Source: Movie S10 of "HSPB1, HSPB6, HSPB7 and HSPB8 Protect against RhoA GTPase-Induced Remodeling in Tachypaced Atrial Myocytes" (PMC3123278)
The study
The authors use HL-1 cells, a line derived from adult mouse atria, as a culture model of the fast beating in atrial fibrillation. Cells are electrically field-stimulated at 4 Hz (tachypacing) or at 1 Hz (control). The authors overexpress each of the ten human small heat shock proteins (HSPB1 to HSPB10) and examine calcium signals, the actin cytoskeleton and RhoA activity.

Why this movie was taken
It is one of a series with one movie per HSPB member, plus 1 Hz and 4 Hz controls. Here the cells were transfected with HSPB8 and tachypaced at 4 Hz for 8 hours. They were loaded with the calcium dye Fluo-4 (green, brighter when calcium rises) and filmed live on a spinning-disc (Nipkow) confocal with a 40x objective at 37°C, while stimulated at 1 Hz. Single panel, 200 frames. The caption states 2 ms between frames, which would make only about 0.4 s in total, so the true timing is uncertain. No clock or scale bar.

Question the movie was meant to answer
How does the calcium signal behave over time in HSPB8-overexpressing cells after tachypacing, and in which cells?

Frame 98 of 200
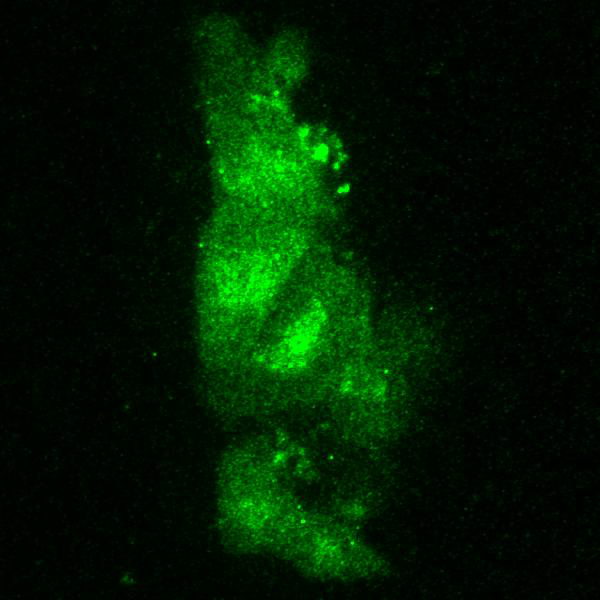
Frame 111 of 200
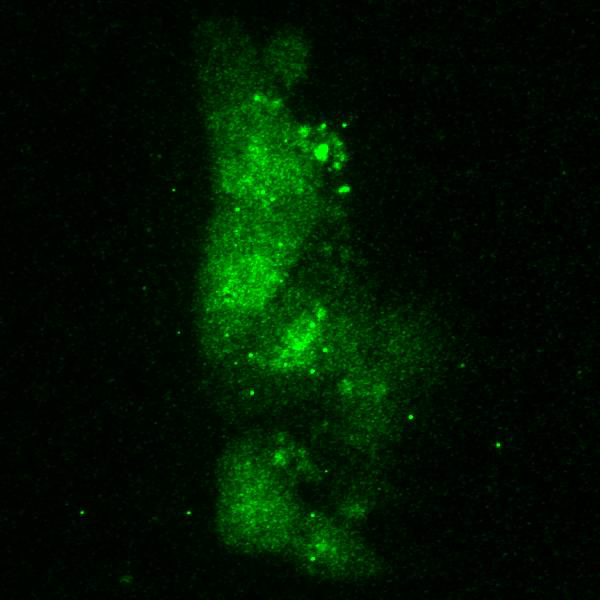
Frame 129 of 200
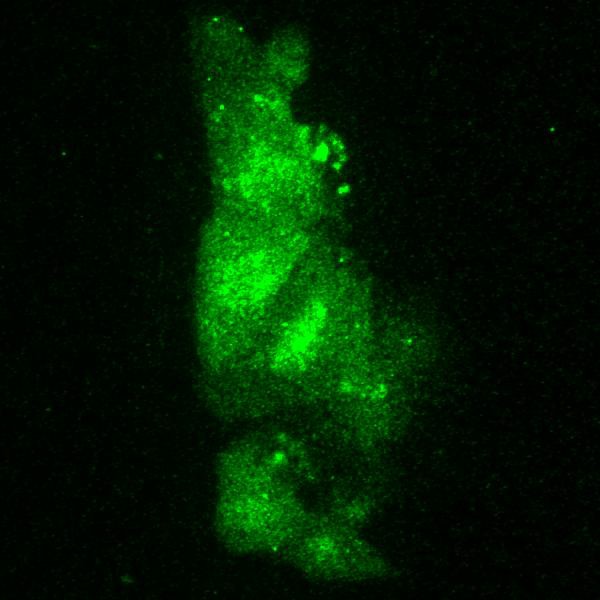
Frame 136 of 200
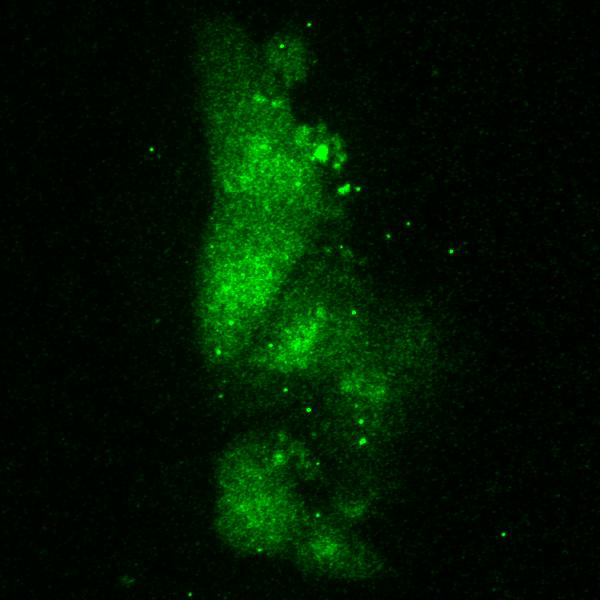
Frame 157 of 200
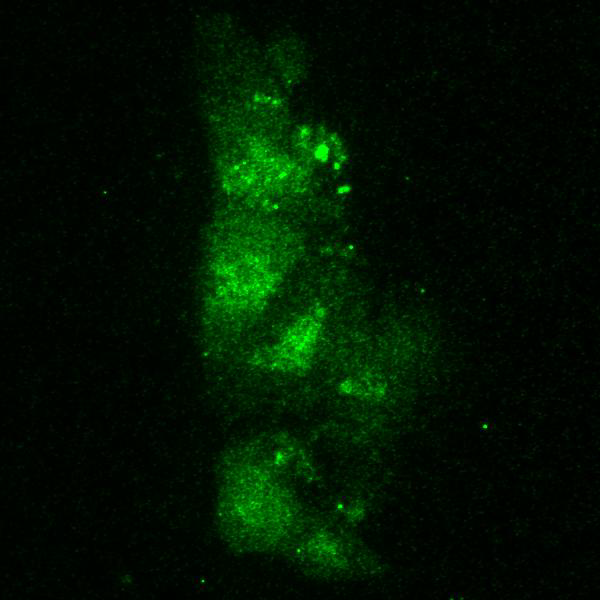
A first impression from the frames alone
The local extra rises all start early in a paced beat, never in the rest interval. By the notes, the central cell's extra rise starts about 2 frames after its beat onset (100 versus 98), and the slower neighbour's about 5 to 7 frames after (193 to 195 versus 188). The small cell's late rises peak about 5 to 6 frames after onset (beats 3 and 6). No local rise was noted in the last 15 or so frames of any cycle. From other work, overload waves typically arise in diastole, after release channels have recovered. This timing may instead mean delayed recruitment of interior release sites. Atrial myocytes with few T-tubules are known to release first near the membrane, with release then moving inward. A prolonged action potential or IP3-receptor release could also act while calcium is still high (inference). Four events are few, and the pattern was noticed afterwards.

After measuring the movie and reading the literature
Oversized local calcium releases ride on paced beats
In three cultured heart-muscle cells from two films, six oversized local calcium releases all began within about two frames of a paced beat, but a wider automatic count found that 9 of 22 local excesses in six films began later, so the early timing is not a rule.

The reader's rule, that local rises all start early and never in rest, does not hold as a rule. An automatic count over six films found 22 local excesses, of which 13 began within five frames of a beat and 9 later; in this film 7 of 10 were early. The lower-right cell stayed high through two rest intervals, and small rest-interval rises cannot be excluded, since the detector found only 5 of 24 artificial events at 15 counts, though 24 of 24 at 40.

A narrower statement survives. Six discrete oversized releases, in three cells of two films, all departed from the normal beat at +1 or +2 frames. In the central cell one end doubled while the other end was unchanged, and the excess moved to the lower edge over about three frames. In the HSPB7 film the right end of one cell rose 2.5-fold twice, while the left part of that process and the adjoining cell hardly changed. The small cell's three events are only 1.4-fold and could be ordinary variation.

Early excess alone proves little, because any larger beat exceeds the average from its start. I therefore scaled the ordinary beat to the same height. In all six events the remainder is positive only from about +3, with half-rise 0.3 to 0.75 frame later. This favours an additional, slightly delayed component, as the reader proposed, though the delay is below one frame.

What causes it is untested. If the extra release emptied the store, the next beat should be weak. It was in the central cell (84 then 26) and the HSPB7 cell (127 then 32), but not in the small cell (44 then 30, within its normal range; 43 then 44). That is 2 of 4, so depletion is possible only for two cells. Store overload is not excluded, because a full store can help a paced trigger spread. Voltage and membrane structure were not recorded.

The neighbour's final ramp and the lower cells' plateaus are better read as slow calcium elevation and should not be pooled with these events.

Only one of five other films repeats the large form; both controls and the other two HSPB8 films lack it, so no link to HSPB8 is shown. The paper's calcium figures, 1, 3, 6 and S1, plot whole-cell amplitude. A delayed secondary release within the large beat, then a weak beat, is already described in rabbit atrial alternans. What remains is a modest, sporadic example in HL-1 cells.

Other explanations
1. Spontaneous overload waves in the rest interval: about 10% for the six events. Against: 6 of 6 are beat-locked; no large rest wave with 24/24 sensitivity at 40 counts in this film. For: small rises could be missed.
2. Slow elevation or poor calcium removal: about 80% for the lower-right, lower-left and neighbour cells, which are a separate behaviour. For: plateaus through rest, climbing baseline, long excesses ending at +22 to +26.
3. Ordinary beat-to-beat amplitude variation: about 20%. For: any larger beat shows early excess, so early timing alone is weak evidence, and the small cell's events are only 1.4-fold. Against: scaled-shape residuals are late and positive in 6 of 6, and the change is local in two cells.
4. Prolonged or double action potential: about 15%. Against for the central cell: its other end is unchanged on that beat. Not tested for the small cell.
5. Ripple, focus or saturation: under 5% for central and HSPB7; higher for the neighbour's last frames, which saturate.
6. Selection: the pattern was noticed afterwards; six events come from three cells. No p value is offered.
The rivals overlap and apply to different cells, so they do not sum to 100%.

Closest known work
Nearest: PMC9855423 (opened), rabbit atrial cells in alternans, where the large beat has a secondary local release with latency, followed by a weak beat. Same: a later extra release inside a paced beat; weak next beat (here only 2 of 4). Differs: stable alternans at 1.6-2.5 Hz and room temperature, centre-to-edge direction.
PMC5796647 (opened): late calcium sparks and short ripples during the evoked transient in ventricular cells; smaller and during decay.
PMC8063103 (opened): model of edge-to-centre spread and its failure after rapid pacing; no sporadic events.
PMC3596315 (opened): irregular and alternating responses in HL-1 cells at short intervals; whole-cell.
PMC6107030 (opened): model linking channel layout to atrial transients and spontaneous release.
Left as new: only that such sporadic events occur in three tachypaced HL-1 cells at a 1 Hz test rate. 'Triggered waves' in atrial cells are known to me from memory; two searches did not return that work, so it is a lead only.

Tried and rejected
First rest-rise detector recovered only 11/36 injected events; replaced. The replacement was calibrated by injection only in this film, not in the others. Its rest-rise hits elsewhere (S1: 2, S2: 1, S9: 5, S17: 0, S18: 3) are mostly weak (3-12 counts); S2 is at the film end and S18 near the film start, and those in S9 at frames 45-49 belong to a dim cell whose response to that beat starts at about +6 to +8. They were not all individually excluded as real.
Depletion as a general consequence: rejected as a claim, 2 of 4. Phase statistics: not offered, events are clustered by cell. My earlier statement that no delay is needed is withdrawn: scaled-shape residuals show a later component in 6 of 6.

